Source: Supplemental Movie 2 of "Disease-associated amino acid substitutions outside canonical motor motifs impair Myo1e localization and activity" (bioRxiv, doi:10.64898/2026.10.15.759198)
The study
Myo1e is an actin- and membrane-associated motor found in kidney podocytes. The authors study two missense variants, A92E and G562R, carried by one child with steroid-resistant nephrotic syndrome. They compare them with wild type in podocyte-derived cells and as purified proteins.

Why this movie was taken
It is the A92E sample of an in vitro gliding assay; companion movies show wild type and G562R. There are no cells. Purified human Myo1e motor-IQ fragment (residues 1-725, GFP-tagged, made in Sf9 insect cells with calmodulin; 1 µM) is held on a nitrocellulose-coated coverslip by anti-GFP antibody. White lines are actin filaments (rabbit skeletal muscle) labelled with fluorescent phalloidin; the myosin is not shown. The buffer contains 2 mM ATP, calmodulin, methylcellulose and an oxygen-scavenging mix. Single-panel fluorescence, 63x objective, one frame every 10 s, printed clock (min:s) 00:00 to 09:50. Scale bar 10 µm.

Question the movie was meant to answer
Do actin filaments move over a surface coated with A92E Myo1e, and if so, how and how fast?

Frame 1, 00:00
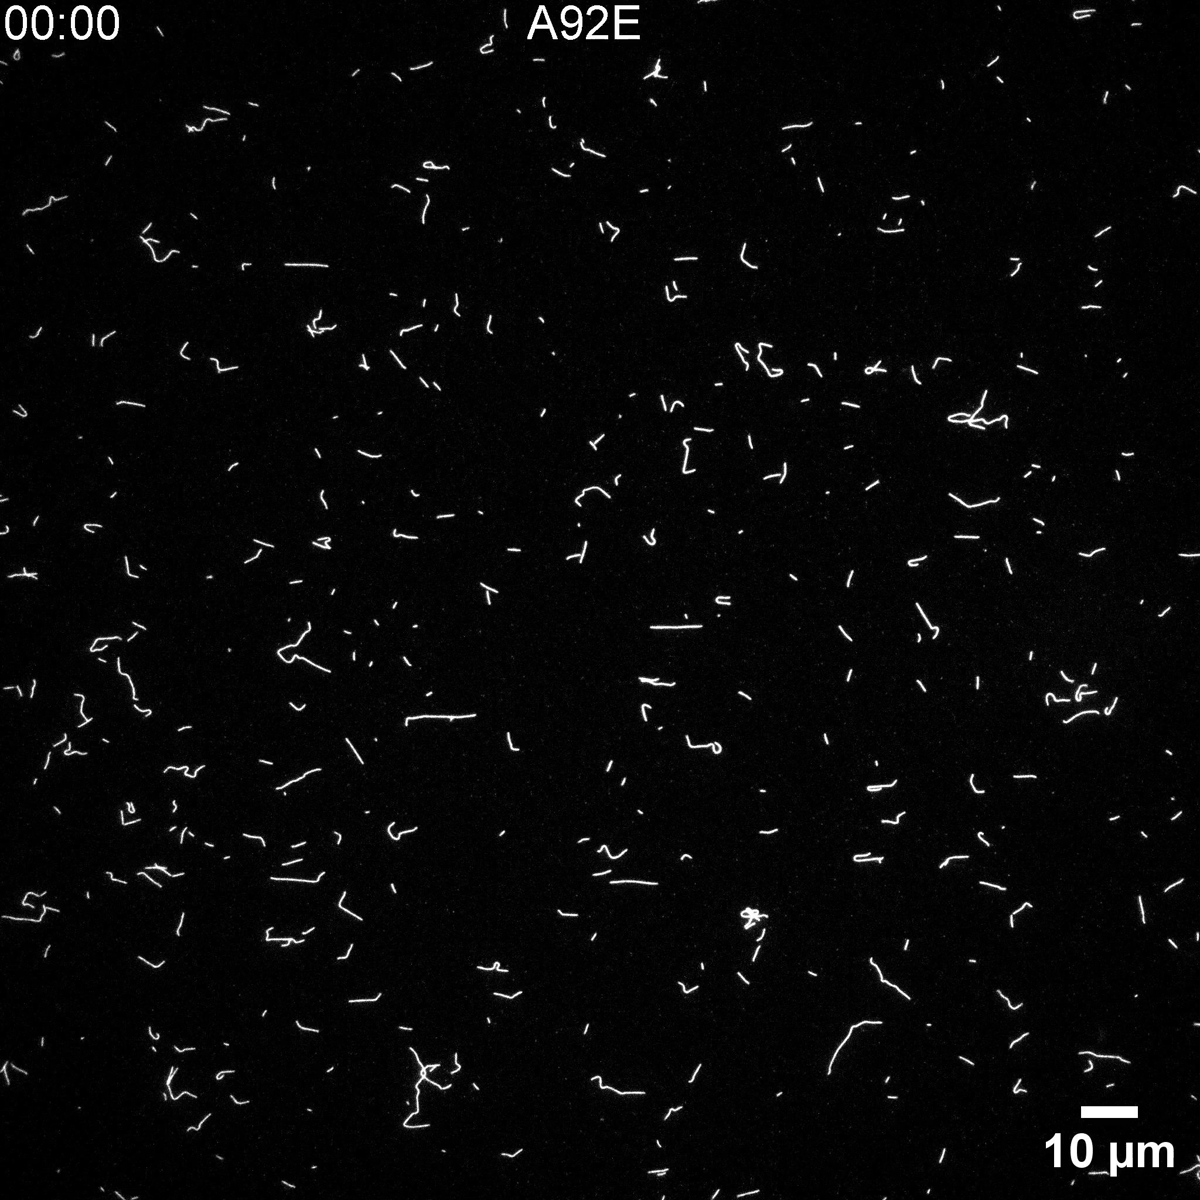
This is a minimal motor system: actin filaments lie on a bed of Myo1e motor-IQ fragments, held to the glass by their GFP tags and supplied with ATP. In a working myosin, ATP binding releases the head from actin. After hydrolysis the head rebinds, and phosphate release is coupled to a stroke amplified by the calmodulin-bound lever arm. Because the motors are anchored and step toward the barbed end, the filament should slide with its pointed end leading. The fragment lacks the membrane-binding tail, so the assay isolates the motor. A92E puts a negatively charged glutamate in place of a small alanine within that motor, and the question is whether it still makes productive strokes.

Filaments are already at the surface, sharply focused and well dispersed. Most are a few micrometres long, and a few reach about 10 µm. Many are hooked, kinked or looped, tighter than thermal bending alone should readily produce in such stiff phalloidin-actin, so they are probably held at several points. That need not mean active motors: methylcellulose also confines filaments near the glass, and bends may have been trapped on landing. One frame cannot show movement. Directed gliding, pinning, or loose diffusion and detachment all remain possible.

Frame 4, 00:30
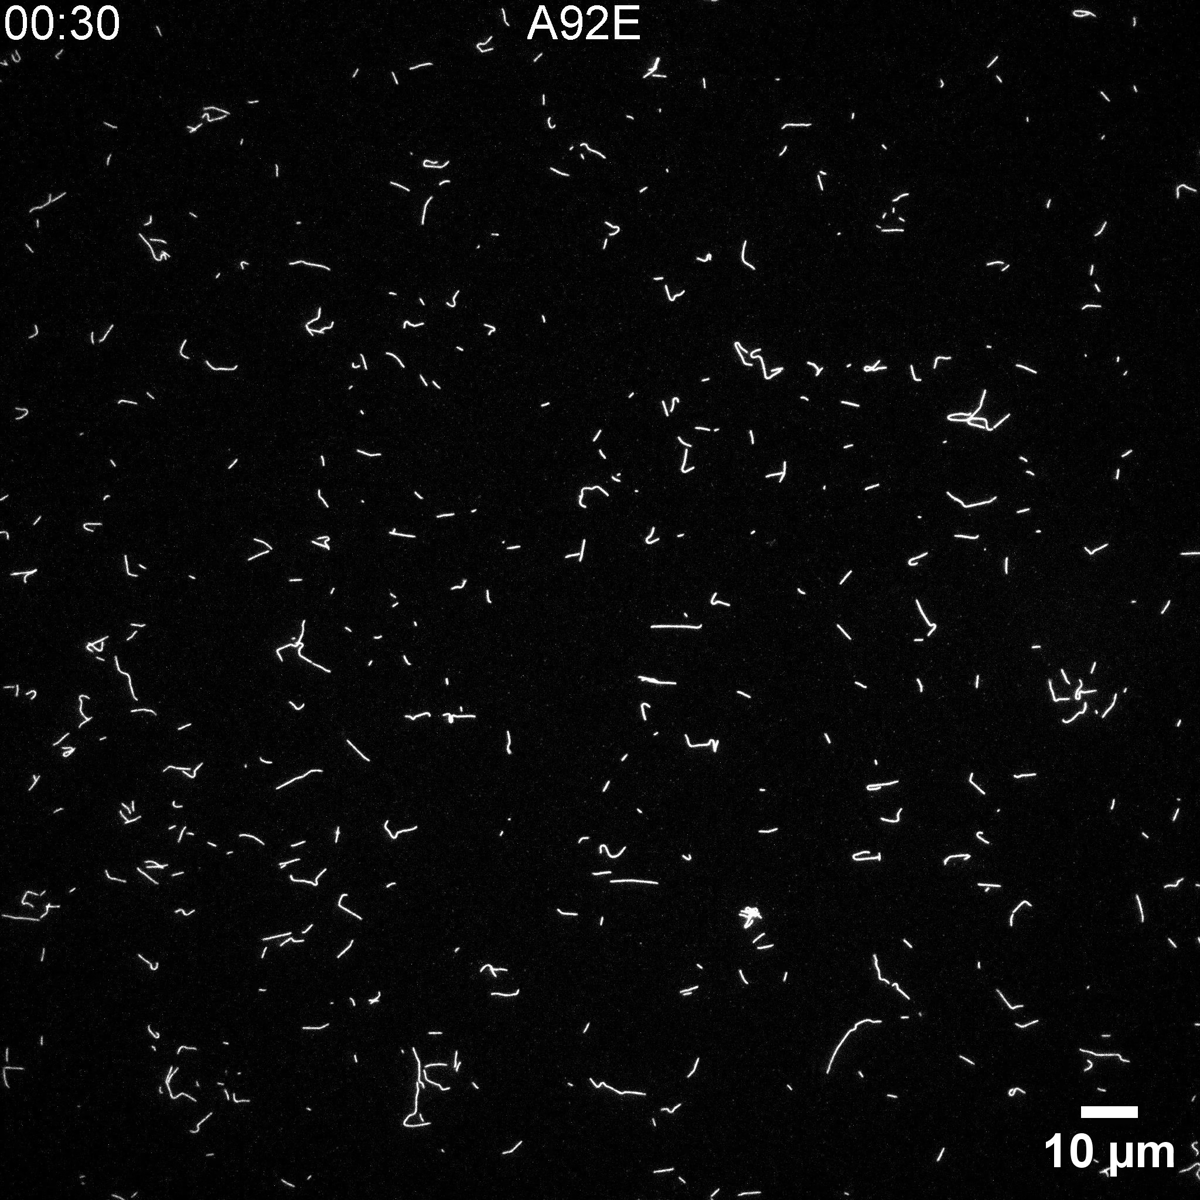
A92E Myo1e is holding actin and transporting little of it, though it probably pulls on some filaments. Over 30 s most filaments keep their place and orientation, including several long straight ones, so fast gliding of the whole population is excluded. In the wild-type companion nearly every filament has moved by this time.

Some filaments are driven into shapes that rest would not produce. One roughly 12 µm filament becomes wavy by 00:20 with its far end still in place, and is in separate pieces by 00:30. Another draws its straight end in by about 3.5 µm and crumples against a kink, and a third, about 5 µm long, folds into a V within 10 s while its rear end shifts some 3 µm. The likeliest reading is that some heads stroke while others hold on, so the segment between them is compressed, buckles and sometimes snaps. Myosin forces break filaments in other gliding assays [PMC7948409]. Thermal bending between attachments and photodamage could contribute, but filaments on G562R fade about as fast and do not crumple like this over the same 30 s. Why some heads hold is unresolved: slow detachment or a fraction of inactive motors would look alike.

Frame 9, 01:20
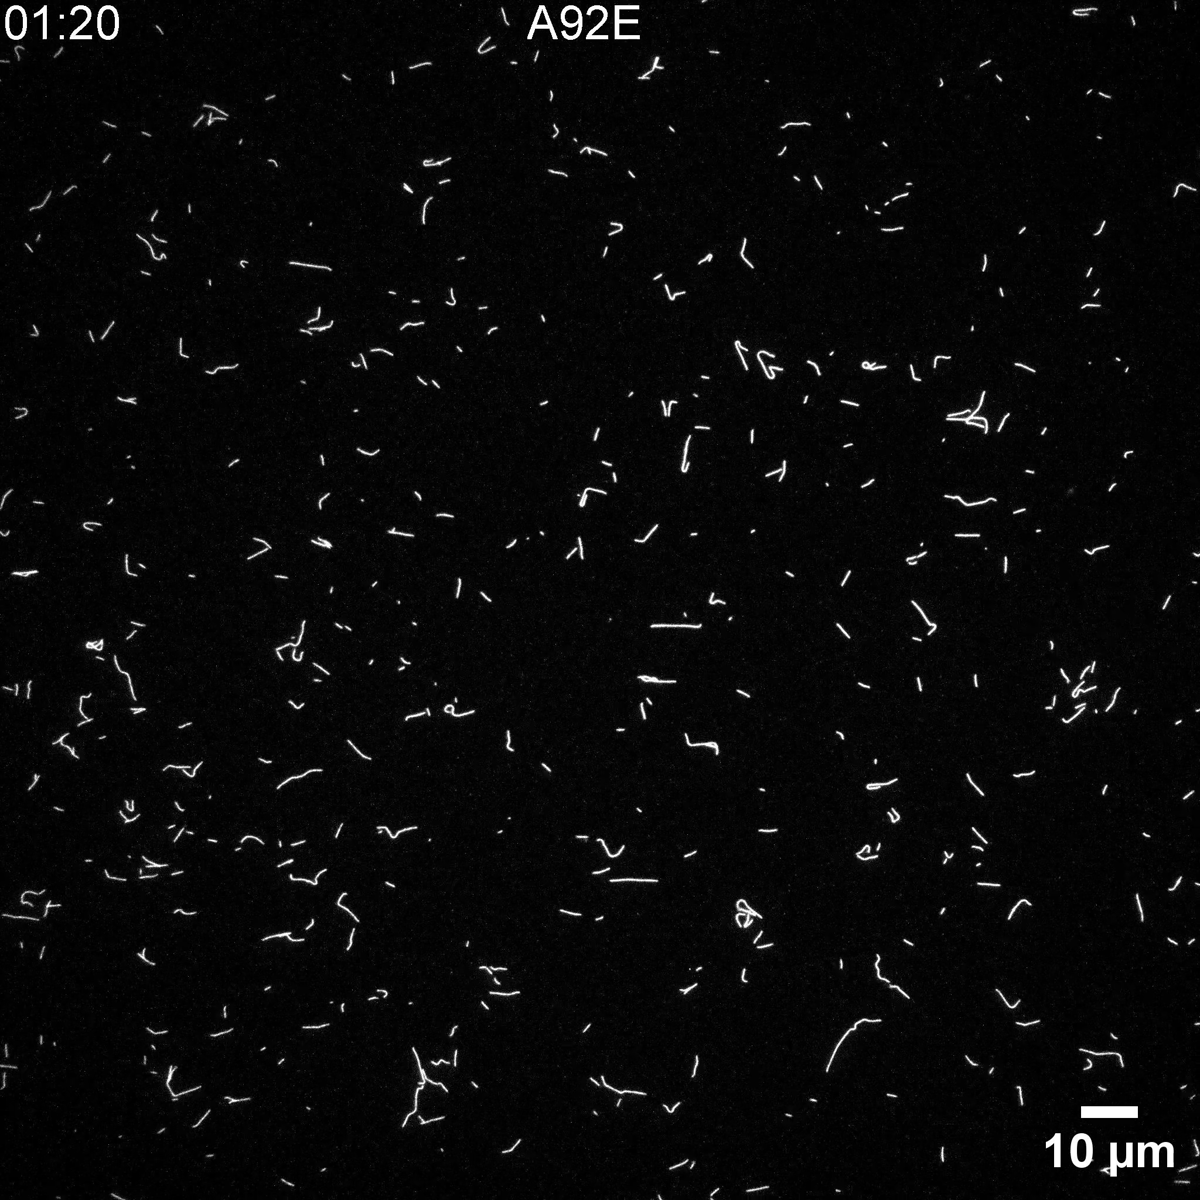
A92E Myo1e still tethers most actin, but a few filaments now slide along their own length. The two straight filaments near mid-field and the long arc end where they began 50 s earlier, so their net sliding is at most about 10 nm/s. By contrast, a filament of about 4 µm creeps roughly 3 µm lengthwise, its rear following its front along a bend, or about 0.06 µm/s. That is slower than the roughly 0.2 µm/s of the wild-type companion, but axial movement with one end leading is what a motor should produce. A92E heads are therefore probably not all inert.

Force and release appear elsewhere too. The broken end of the 12 µm filament bunches up and curls into a ring by 01:20 while its other end stays fixed, as when heads push a filament against a holding point. A compact tangle opens into loops, a closed loop at a filament end springs open by 00:50, and a zigzag filament separates into two pieces, so tethers also let go and strained actin gives way.

Many of the shortest fragments shift or turn without a consistent path, probably diffusing near the glass between attachments. Their movement alone is weak evidence for stroking.

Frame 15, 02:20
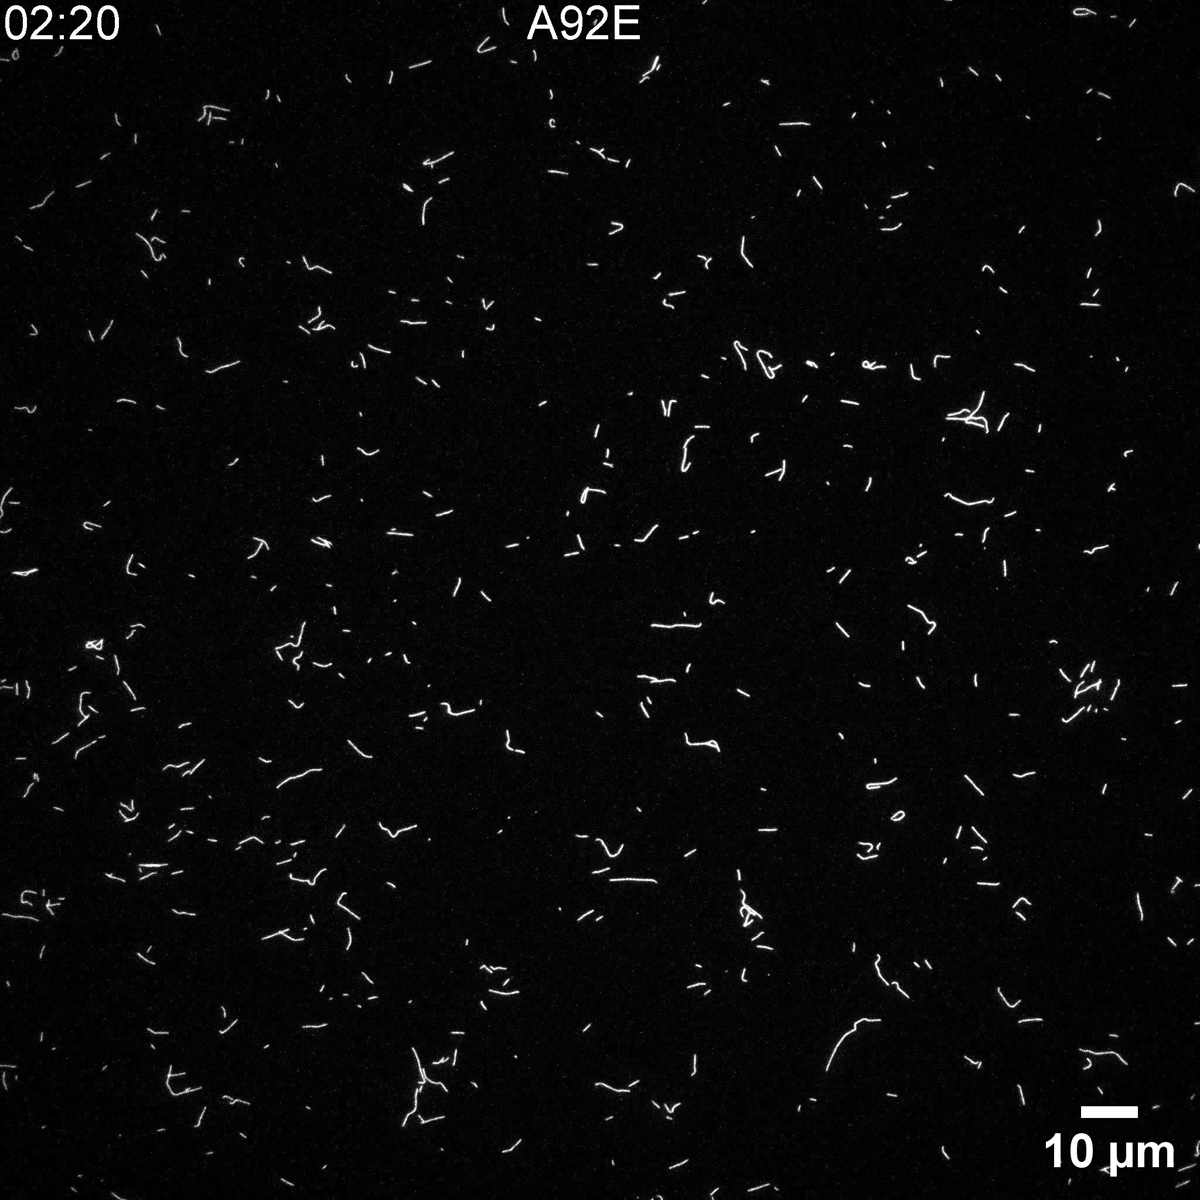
A92E Myo1e keeps its longest filaments in place while pieces that break free begin to travel. The straight mid-field filaments and the long arc keep both ends within about half a micrometre over 60 s, limiting their net sliding to roughly 10 nm/s. The 4 µm filament that was creeping lengthwise stops by 01:40, so even a sliding filament can be caught again.

Breakage continues. The looped tangle rearranges by 01:30 and pushes out a free end, and a short fragment lies above it from 01:50. An apparently straight filament gives way to shorter pieces by 01:50. A V-shaped filament splits at its apex by 02:00, and one arm then heads away, covering about 5 µm in 20 s with little change of direction. That is close to the gliding speed of the wild-type companion, so the arm is probably gliding after losing the attachments that held it, although two nearby pieces and 10 s sampling leave some doubt about identity.

Elsewhere, a looped end opens into a hook and a kinked filament straightens, so tethers release locally. Brief strain between frames or photodamage to tightly held actin could explain breaks without visible buckling, but motors straining pinned filaments remain a good candidate.

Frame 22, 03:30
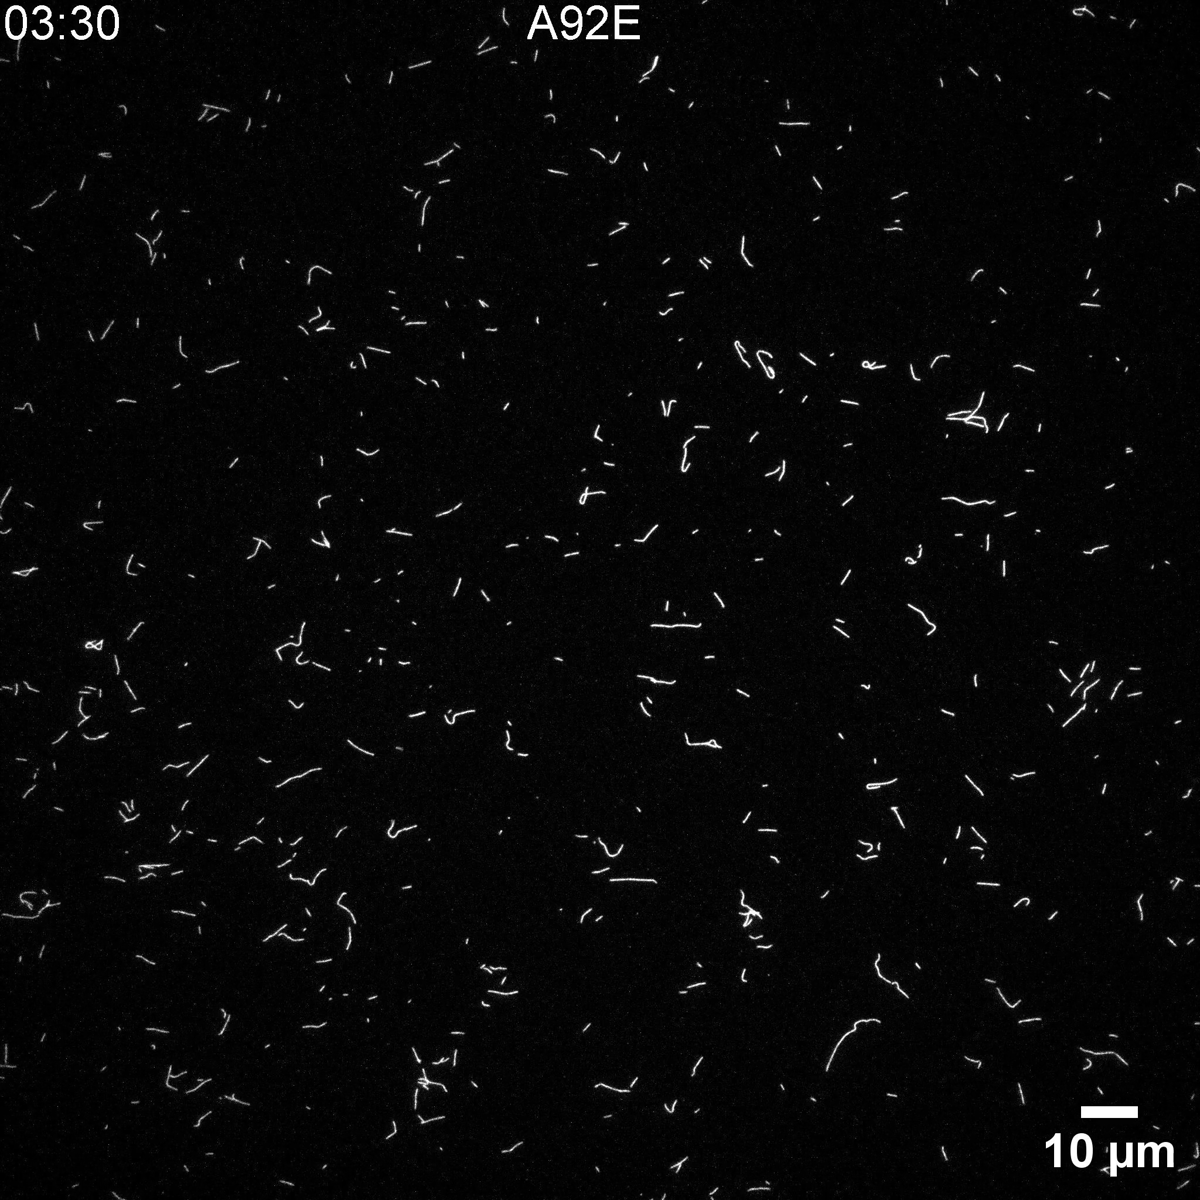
A92E Myo1e still anchors most actin, but a minority of short pieces now travel in a directed way. The arm that separated at 02:00 moves another 11 µm along a gently curving path by 03:10, at about 0.2 µm/s, then stops. A fragment near the looped tangle follows a smooth arc of about 7 µm during the interval. Steps that keep the same heading for tens of seconds, mostly along the fragment's own axis, fit gliding better than free diffusion, which would reverse as often as it advanced. A92E heads therefore probably do make productive strokes when too few holding attachments stand in the way.

Long filaments remain pinned. The straight mid-field filaments and the long arc keep both ends within about half a micrometre over 70 s, a net speed below about 7 nm/s. Bent ones change shape: a small closed ring becomes a horseshoe by 02:30, then a hook and a wavy strand, and a nearly straight filament of about 4 µm by 03:30. Holding points probably let go one after another. Recoil alone could straighten it, so this change does not itself require stroking.

Elsewhere, the large branched assembly loses its long connected strands and a cluster separates into short pieces. Neither break shows its cause.

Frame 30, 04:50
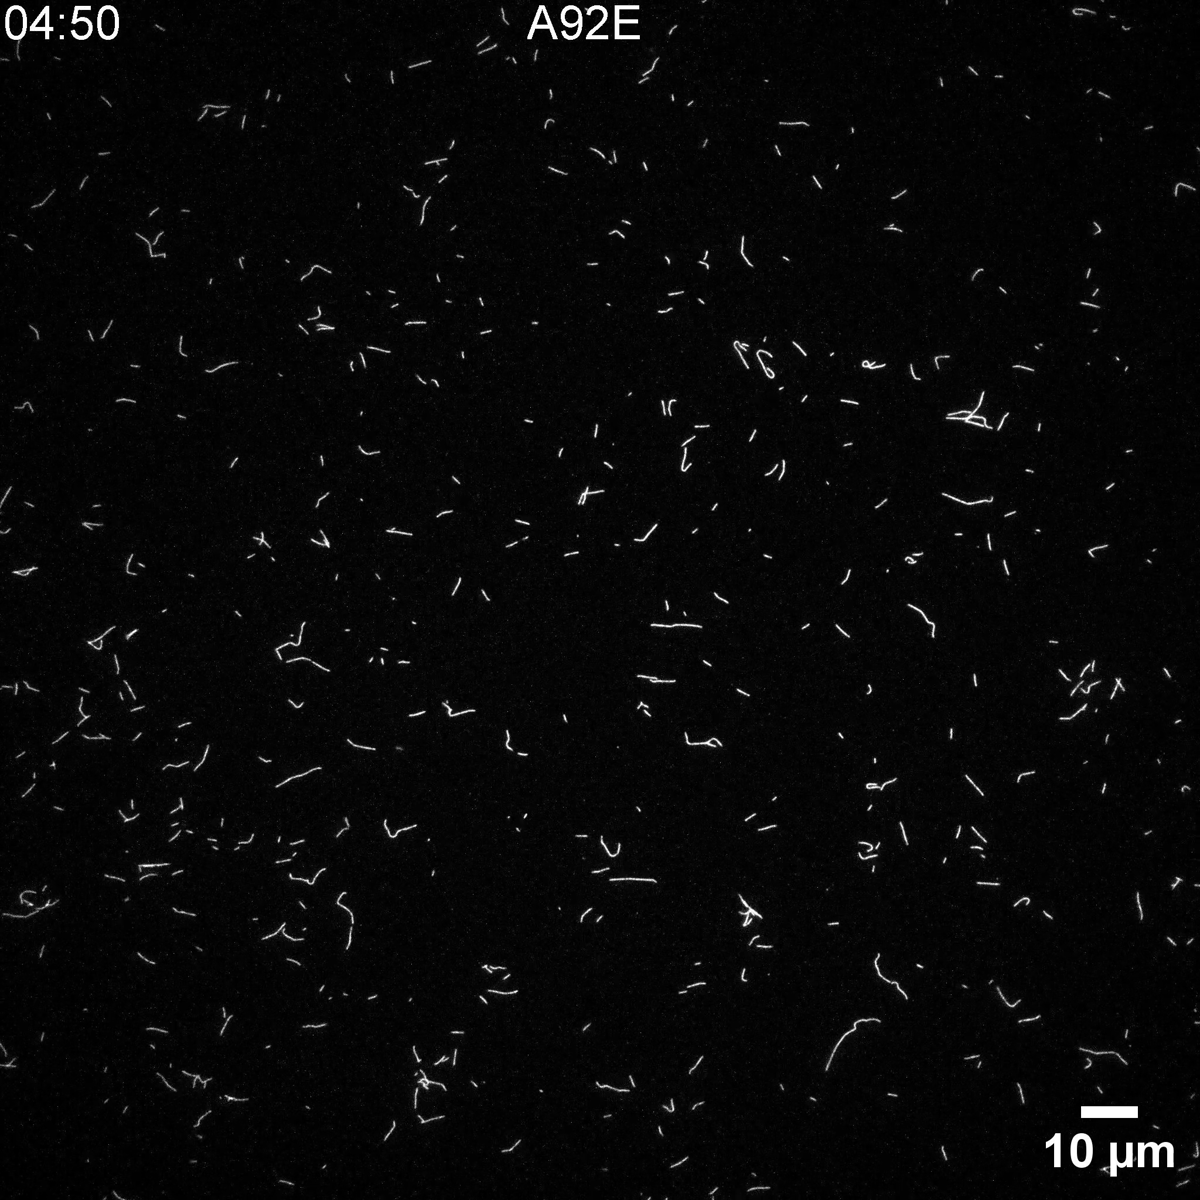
A92E Myo1e continues to hold its long filaments while a few short ones glide and stop. The fragment near the looped tangle keeps going, turning through a smooth curve and covering about 15 µm in 80 s. Its mean speed, about 0.2 µm/s, is close to that of the wild-type companion, although its steps are less even, so episodes of diffusion may be mixed with gliding. Another piece of nearly 3 µm also travels with a steady heading from 04:00.

The filament that was a ring at 02:20 shows the same behaviour on a smaller scale. It sheds a short piece at its rear by 03:40, slides about 3 µm along its own axis by 04:00, and then stays put. Sliding that ends abruptly suggests that a moving filament meets a head that holds it.

The straight mid-field filaments and the long arc again keep both ends within about half a micrometre over 80 s, putting their net sliding below about 6 nm/s. Elsewhere, a compact double loop unfolds into a wider, angular one, and a V separates into two nearly parallel pieces. Stored bending energy and photodamage suffice for these changes. Working and holding attachments therefore probably coexist on this surface, with long filaments always meeting some that hold.

